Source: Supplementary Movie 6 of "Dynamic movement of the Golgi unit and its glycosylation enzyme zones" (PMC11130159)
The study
The authors use CRISPR/Cas9 knock-in tags and super-resolution microscopy to examine how the Golgi complex is built, and where its glycosylation enzymes sit, in cultured cells.

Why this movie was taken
Most of the live imaging was done in Caco2 cells; this movie looks at the Golgi in a second human cell line, T47D. The cells were electroporated with mNeonGreen-giantin, a fluorescent version of a Golgi rim protein, shown in white on black. No drug treatment is stated for this movie. It is a 2D time-lapse by Airyscan confocal microscopy, single channel, played at 300 x real time. The methods give 1 min between images for Airyscan time-lapses; the interval is not stated separately for this file. Scale bar 2 µm. The movie opens with a text card and has a former and a latter part. Coloured arrows and arrowheads were added by the authors to point at places of interest; they are not signal.

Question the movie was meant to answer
How, if at all, do the giantin-labelled Golgi structures in T47D cells change in shape, position and contact with one another over time?

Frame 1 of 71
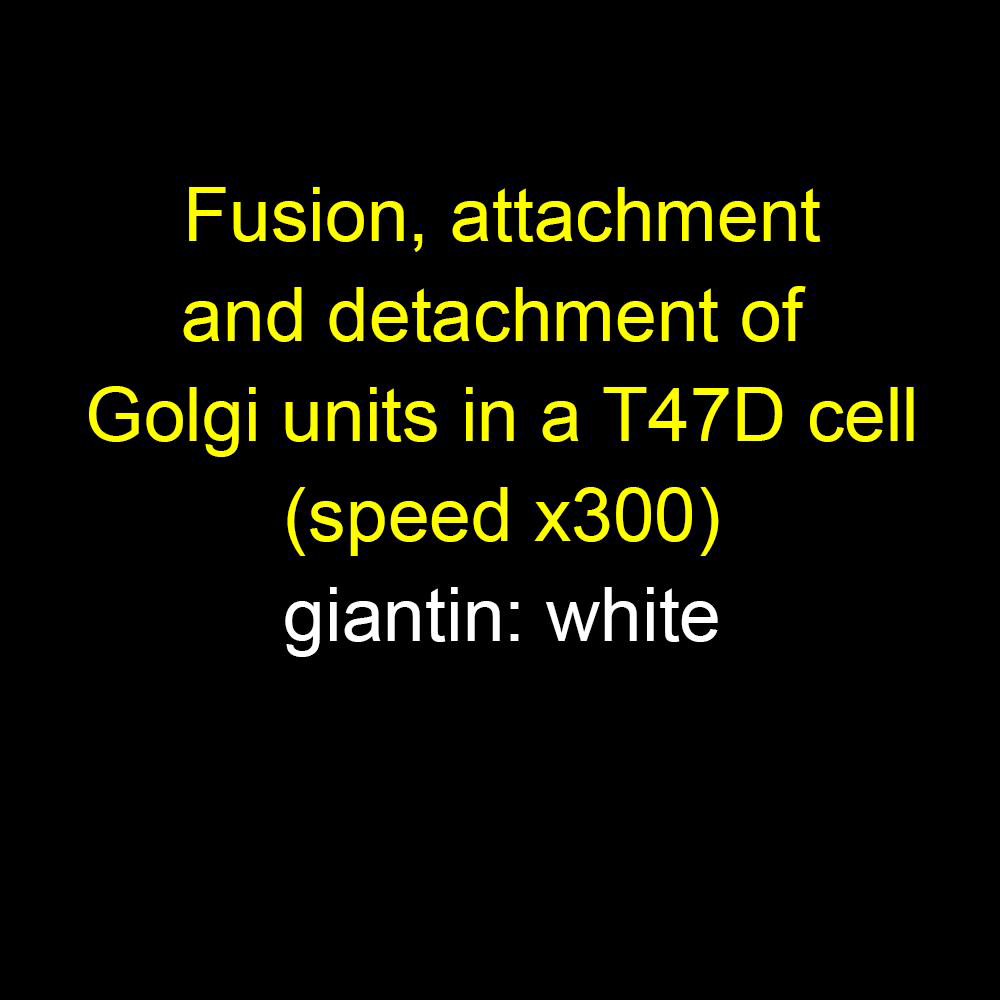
The system is the Golgi complex of a T47D cell, a human breast carcinoma line of epithelial origin. Cargo from the ER crosses its stacked cisternae and is glycosylated on the way. In most vertebrate cells the stacks are also joined side by side into a ribbon near the centrosome, where dynein gathers Golgi membrane along microtubules, while golgins and GRASP proteins help tether and link the stacks. Giantin is a very long coiled-coil golgin anchored in the membrane by its C-terminal tail and concentrated at cisternal rims, so mNeonGreen-giantin should outline the edges of Golgi elements, where neighbours would meet and vesicles are tethered.

The experiment asks whether these elements are fixed parts of one ribbon or separate units that join and part over minutes. Giantin can report contact, merging outlines and separation. It cannot by itself prove that membranes or lumens have become continuous, and in a single optical plane an element drifting out of focus could mimic detachment.

No cell is visible yet, so the Golgi's starting state is unknown. The opening card names fusion, attachment and detachment of "Golgi units", which is the authors' reading, to be tested against the frames that follow.

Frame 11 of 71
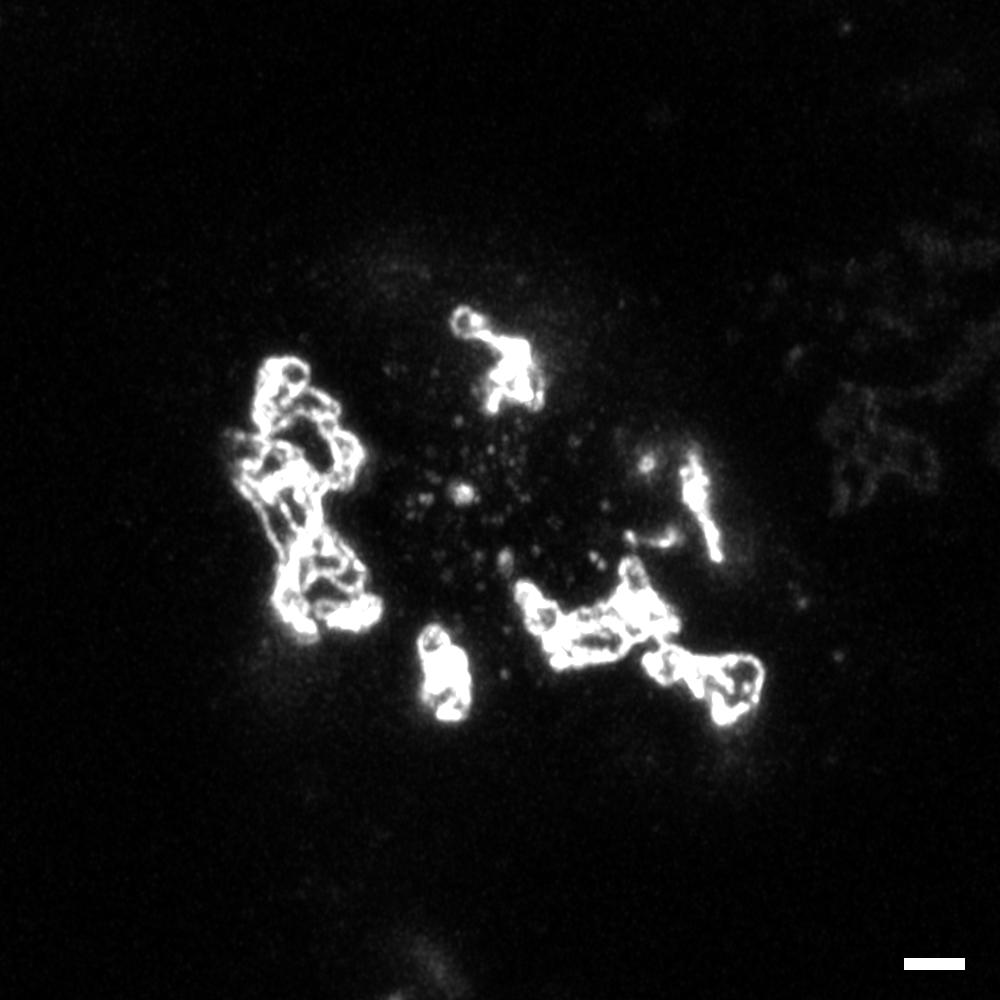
The T47D cell's Golgi appears as several separate bodies in this plane, arranged around a zone of cytoplasm roughly 10 µm across, rather than as one compact ribbon. The largest body is nearly 10 µm long and is a lacework of giantin outlines enclosing dark spaces. Small loops about 1 µm wide sit at the ends of several bodies, one of them on a thin neck. Since giantin favours rims, these outlines are probably the edges of cisternae seen face-on, with little giantin in their centres, while the solid bars may be stacks seen edge-on or crowded together. In nocodazole-dispersed HeLa mini-stacks, giantin rings seen face-on average 0.95 µm (PMC6294550), close to these loops. Swollen cisternae could also look like rings.

Faint puncta fill the central zone, so it is unlikely to be nucleus in this plane. They may be giantin-bearing vesicles or small Golgi fragments, perhaps near the centrosome, which is unmarked. Bodies that look separate could still join above or below. This is the starting state, so no attachment, fusion or detachment can be judged yet.

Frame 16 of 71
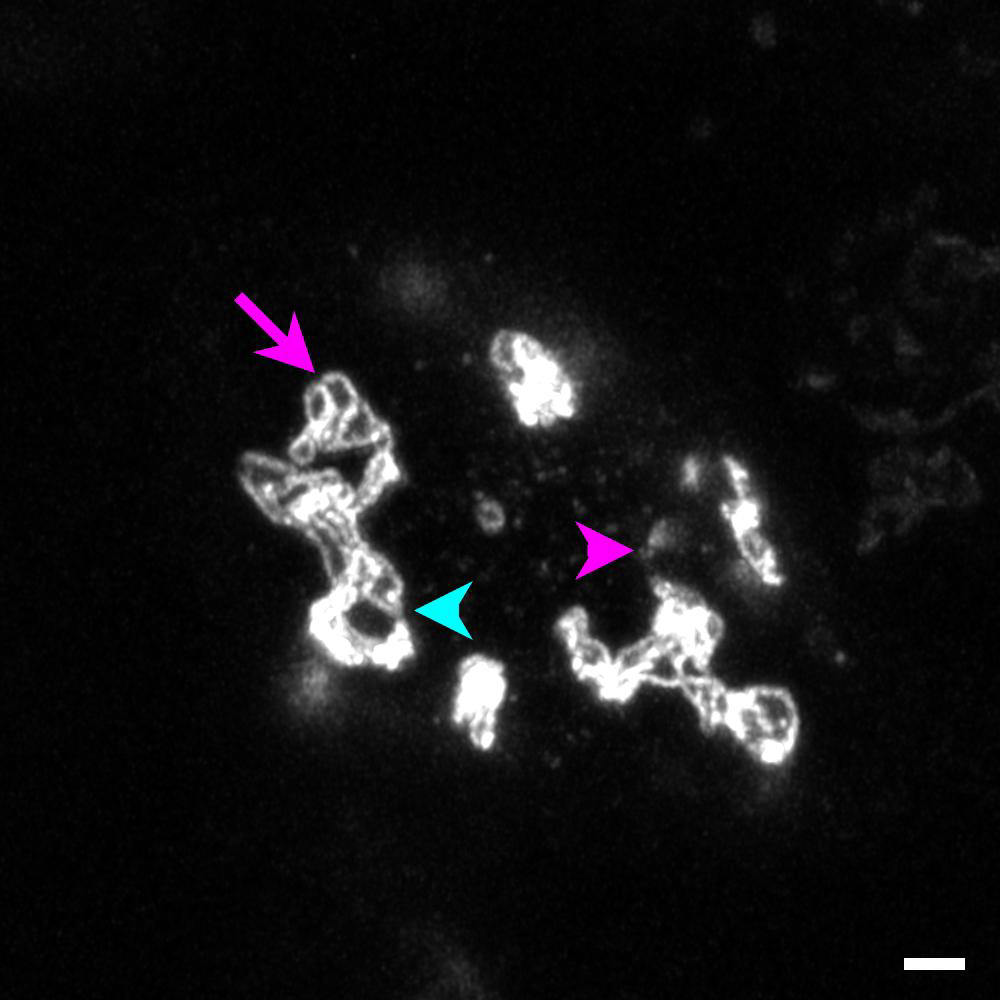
The Golgi elements remodel within about five minutes (at 1 min per image). They also all shift together by roughly 1.5 µm, and the Golgi of a neighbouring cell moves the same way, so that shift is mostly field drift and not Golgi transport. At one end of the largest body, the crossed outlines give way to a single opening about 1.5 µm wide. At its other end, two loops now sit side by side. Neighbouring rims are probably tilting and sliding past one another, though a slightly different optical section could contribute.

The two lobes of the lower-right body were already in contact at the start. Their junction now stretches into a few thin giantin outlines without breaking, so this is remodelling of an existing link and not a new attachment. Above them, a small free element changes from a short bar to a ring, then fades, while the gap to the lower-right body below it narrows. This fits a disc turning face-on and leaving focus; its docking is not shown. A central spot likewise becomes a ring, suggesting it is a small cisternal element rather than a vesicle. The uppermost body's looped end draws in against its main mass, so its thin neck was flexible.

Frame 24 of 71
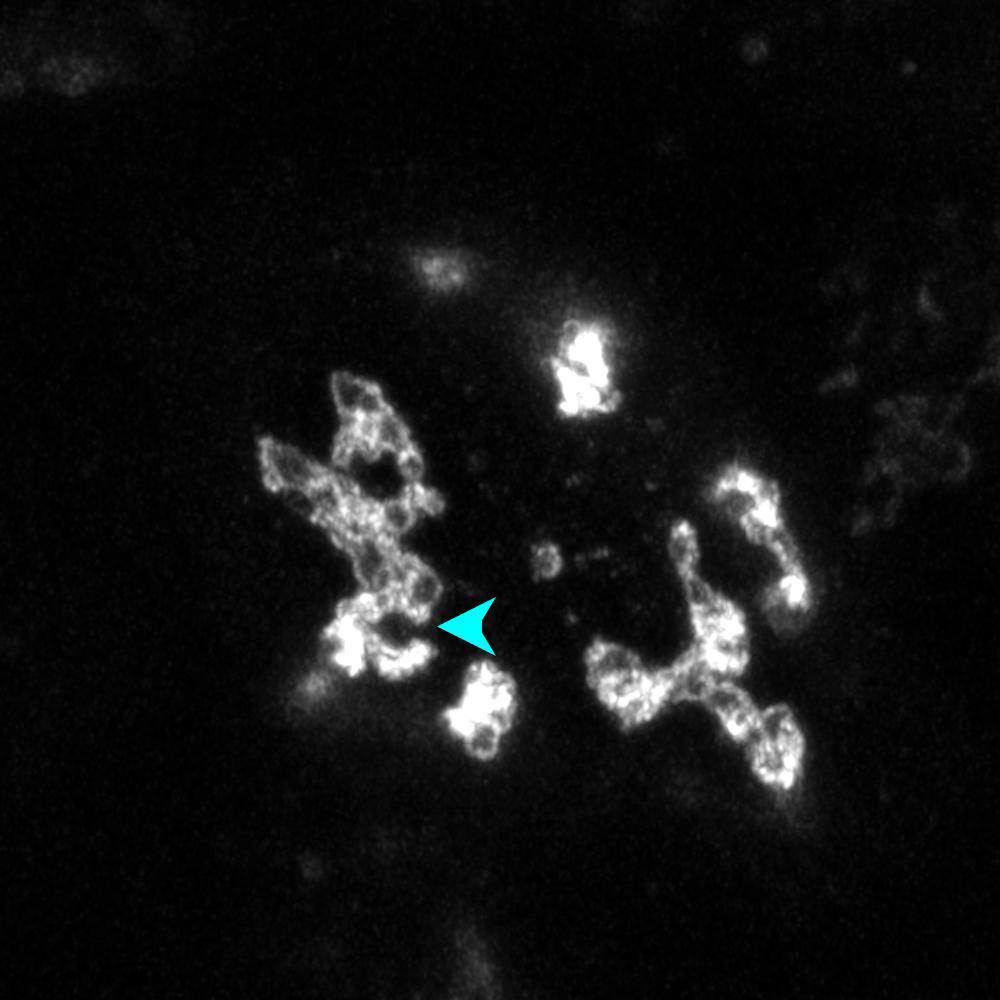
Over about eight minutes, the Golgi elements both make and lose contacts, as expected if they are semi-independent units rather than parts of a fixed ribbon. The small element above the lower-right body gains a giantin-positive contact: that body extends a tapering tip, and within about one minute its point meets the element, which is still hazy. The element then sharpens, and by about four minutes it is a clear loop resting on the tip, which it remains. Golgin tethering could hold it there, with microtubule motors possibly supplying the pull, but neither is labelled.

At the upper end of the largest body, the two adjacent loops lose the rim between them and become one outline within about three minutes. This is the strongest fusion candidate so far, though one cisterna sliding over another could look similar. At its lower end, the rim around the opening stays closed for about five minutes, then parts on its inner side within the next minute, consistent with local detachment in this plane. The central ring stays separate throughout, so a small unit can persist without docking.

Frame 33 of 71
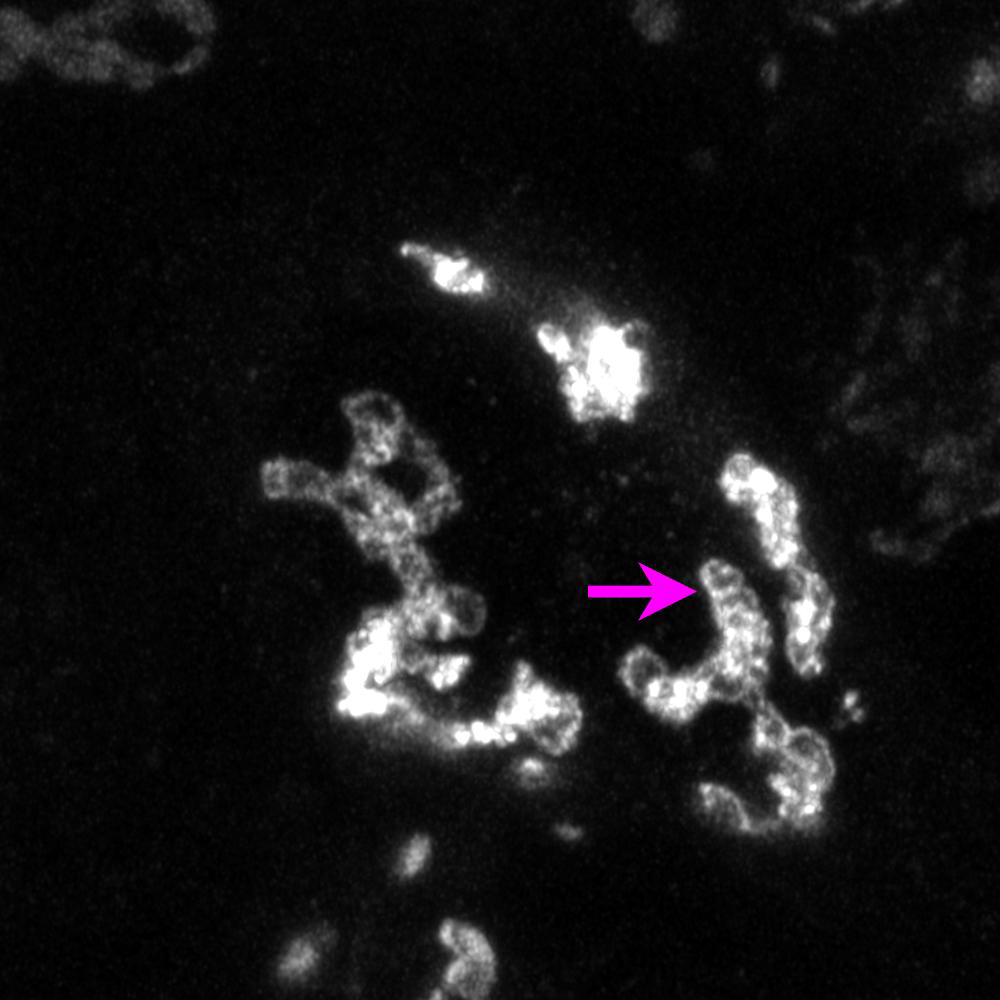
The small unit that docked on the lower-right body now appears to be taken into it. Over about seven minutes its loop narrows to a pointed tip on a tapering neck, then within the last two minutes the neck is replaced by a broad, blunt end with rounded rim outlines. This fits a tethered unit merging with its host, although shortening or tilting of the neck would look similar, and giantin cannot show lumenal mixing.

The parted rim on the largest body stays open, which strengthens the case for local detachment. Below it, the formerly separate neighbour sends a beaded giantin arm toward the largest body's lower end, but a stretch of about 1 µm between them holds only haze, so they approach without a resolved bridge. The arm sharpens as other Golgi elements come into view, so it may partly be an existing extension entering focus. The same caution applies to the thin-stalked arm now seen on the lower-right body. The central ring fades without visible docking, so its fate is unknown.

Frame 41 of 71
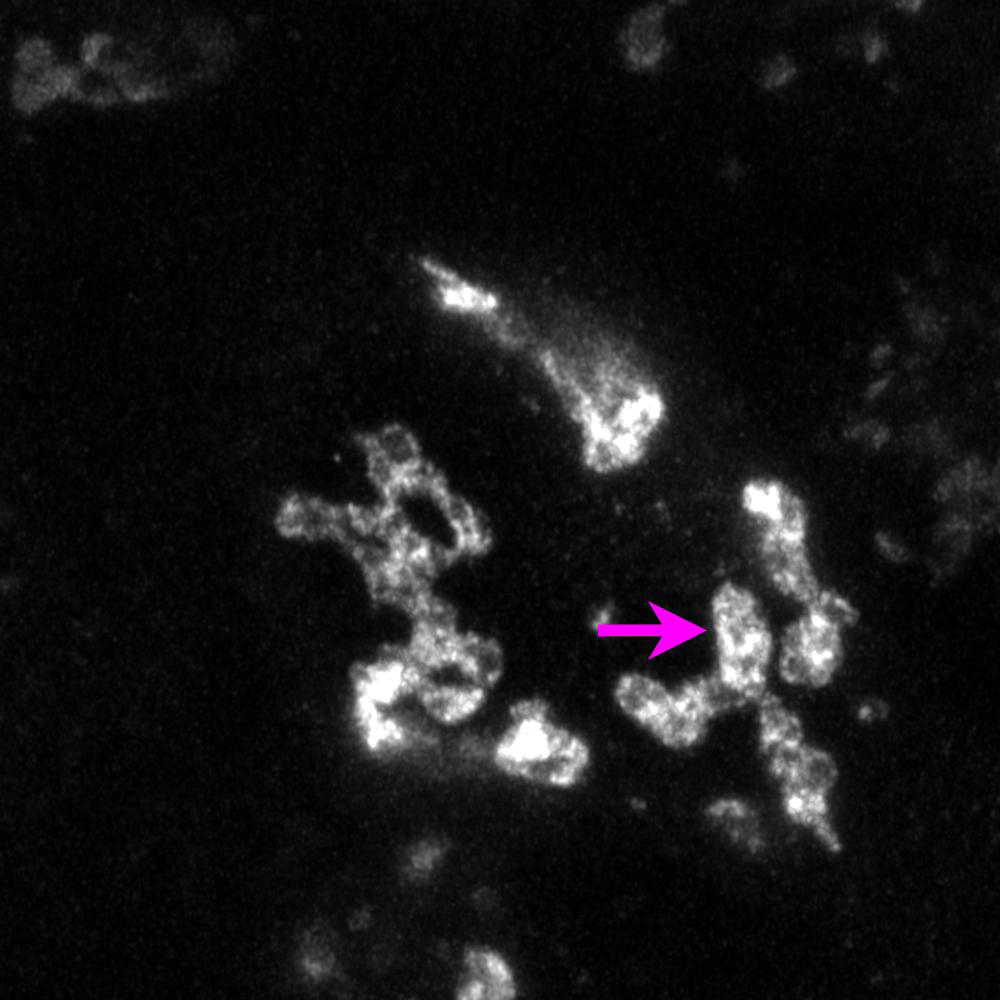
The small unit taken up by the lower-right body now becomes hard to tell from its host, which strengthens the fusion reading. Its end first narrows to a knob on a short neck around three minutes in, so the earlier blunt end was not yet full integration. Over the next five minutes the neck broadens and the arm becomes a compact oval with no visible boundary. Membrane mixing is probable, but lumenal mixing is untested.

Detachment on the largest body looks reversible: its parted rim closes again, as the prong and loop now encircle one opening. The loop blurs and returns as the focal plane shifts, however, so the closing segment may have come into view.

The largest body's lower lobe and the neighbour's beaded arm meet end to end for about four minutes. Both ends are sharp, yet a dark notch roughly half a micrometre wide stays between them, so they abut without visibly joining. The focal shift then turns this region to haze, so whether they part is unknown. The same shift leaves the thin-stalked arm as a faint isolated piece. Meanwhile, the two uppermost bodies send tapering ends that meet in a faint giantin-positive link before the shift, a better candidate for new attachment.

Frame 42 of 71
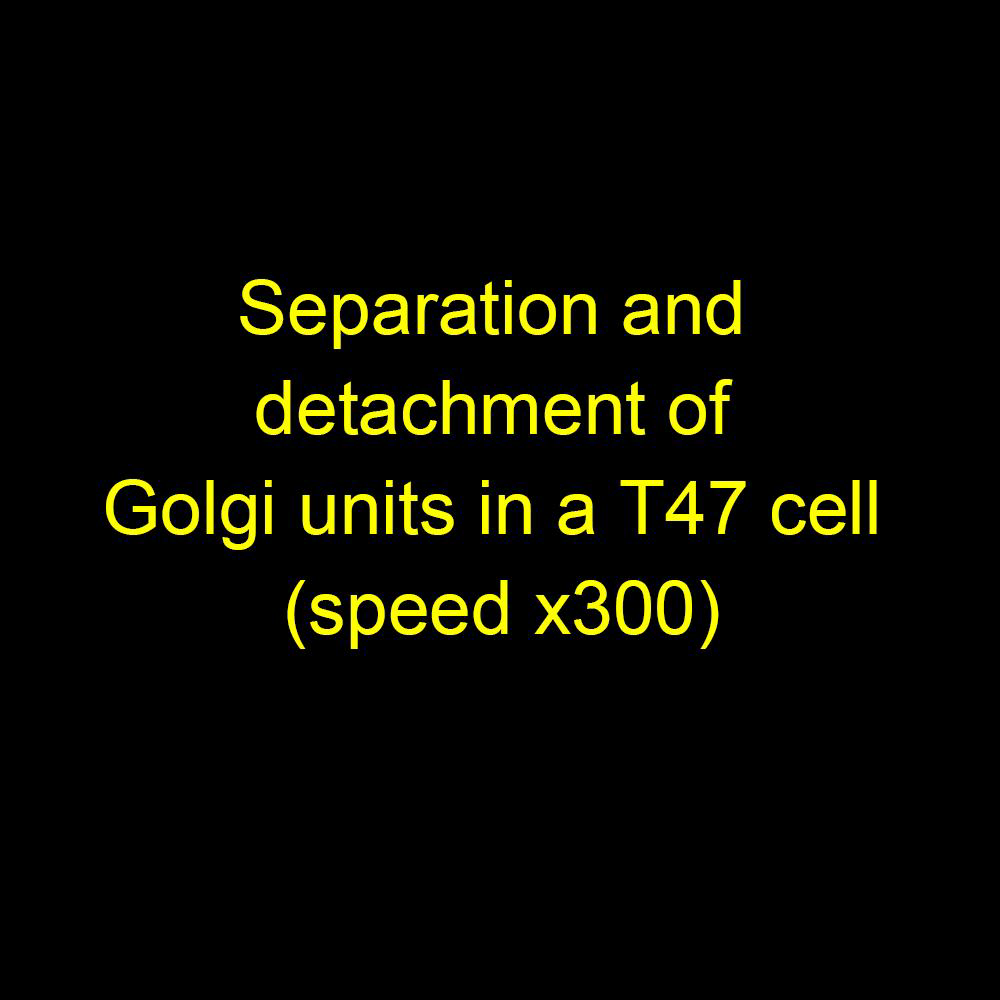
No Golgi is in view here, so the system's state is not observed. A card opens the latter part of the movie and names separation and detachment of Golgi units, again the authors' reading. The part that just ended closed with the absorbed unit as a compact oval in the lower-right body; its later fate is unknown, and the card does not say whether the same cell follows.

The two terms probably describe different processes. Separation would divide one unit, perhaps by narrowing a membrane neck until it is cut, the reverse of fusion. Detachment could need only the release of tethers between units that were never continuous, possibly with motor pull. Giantin would show a thinning neck in the first case and a gap between two already complete rims in the second. In one plane, the parted pieces must both stay sharp for either to be convincing.

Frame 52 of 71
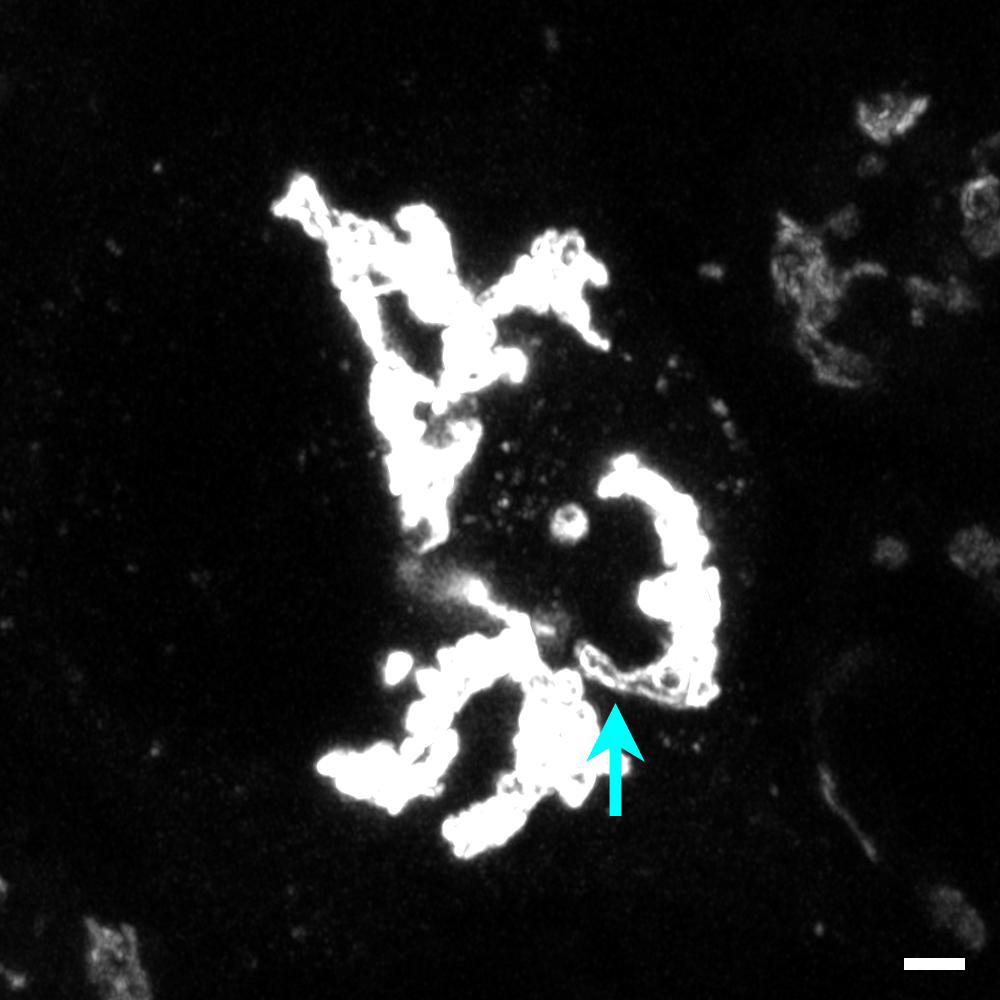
The Golgi again consists of several large bodies around a central zone of giantin puncta, but this is the first view of the latter part, so it sets a starting state and shows no separation yet. The layout recalls the earlier part, including a free ring about 1.3 µm wide, though whether this is the same cell is unclear.

The crescent-shaped body has a thin lower arm, marked by the authors, in which paired giantin outlines enclose a narrow space. A loop nearly 2 µm long ends the arm beyond a slimmer stretch. This is probably one or a few cisternae with their rims visible, and the slimmer stretch could be a neck where the unit later divides. Its tip lies almost against the lower body, with only a narrow, dimmer line between the two outlines, so the arm may already be loosely attached at both ends, or may be about to dock or to part.

The lower body's stalk fades into haze toward the upper body and may continue out of plane. Display saturation hides rims within the thick bodies, so divisions there could be missed.

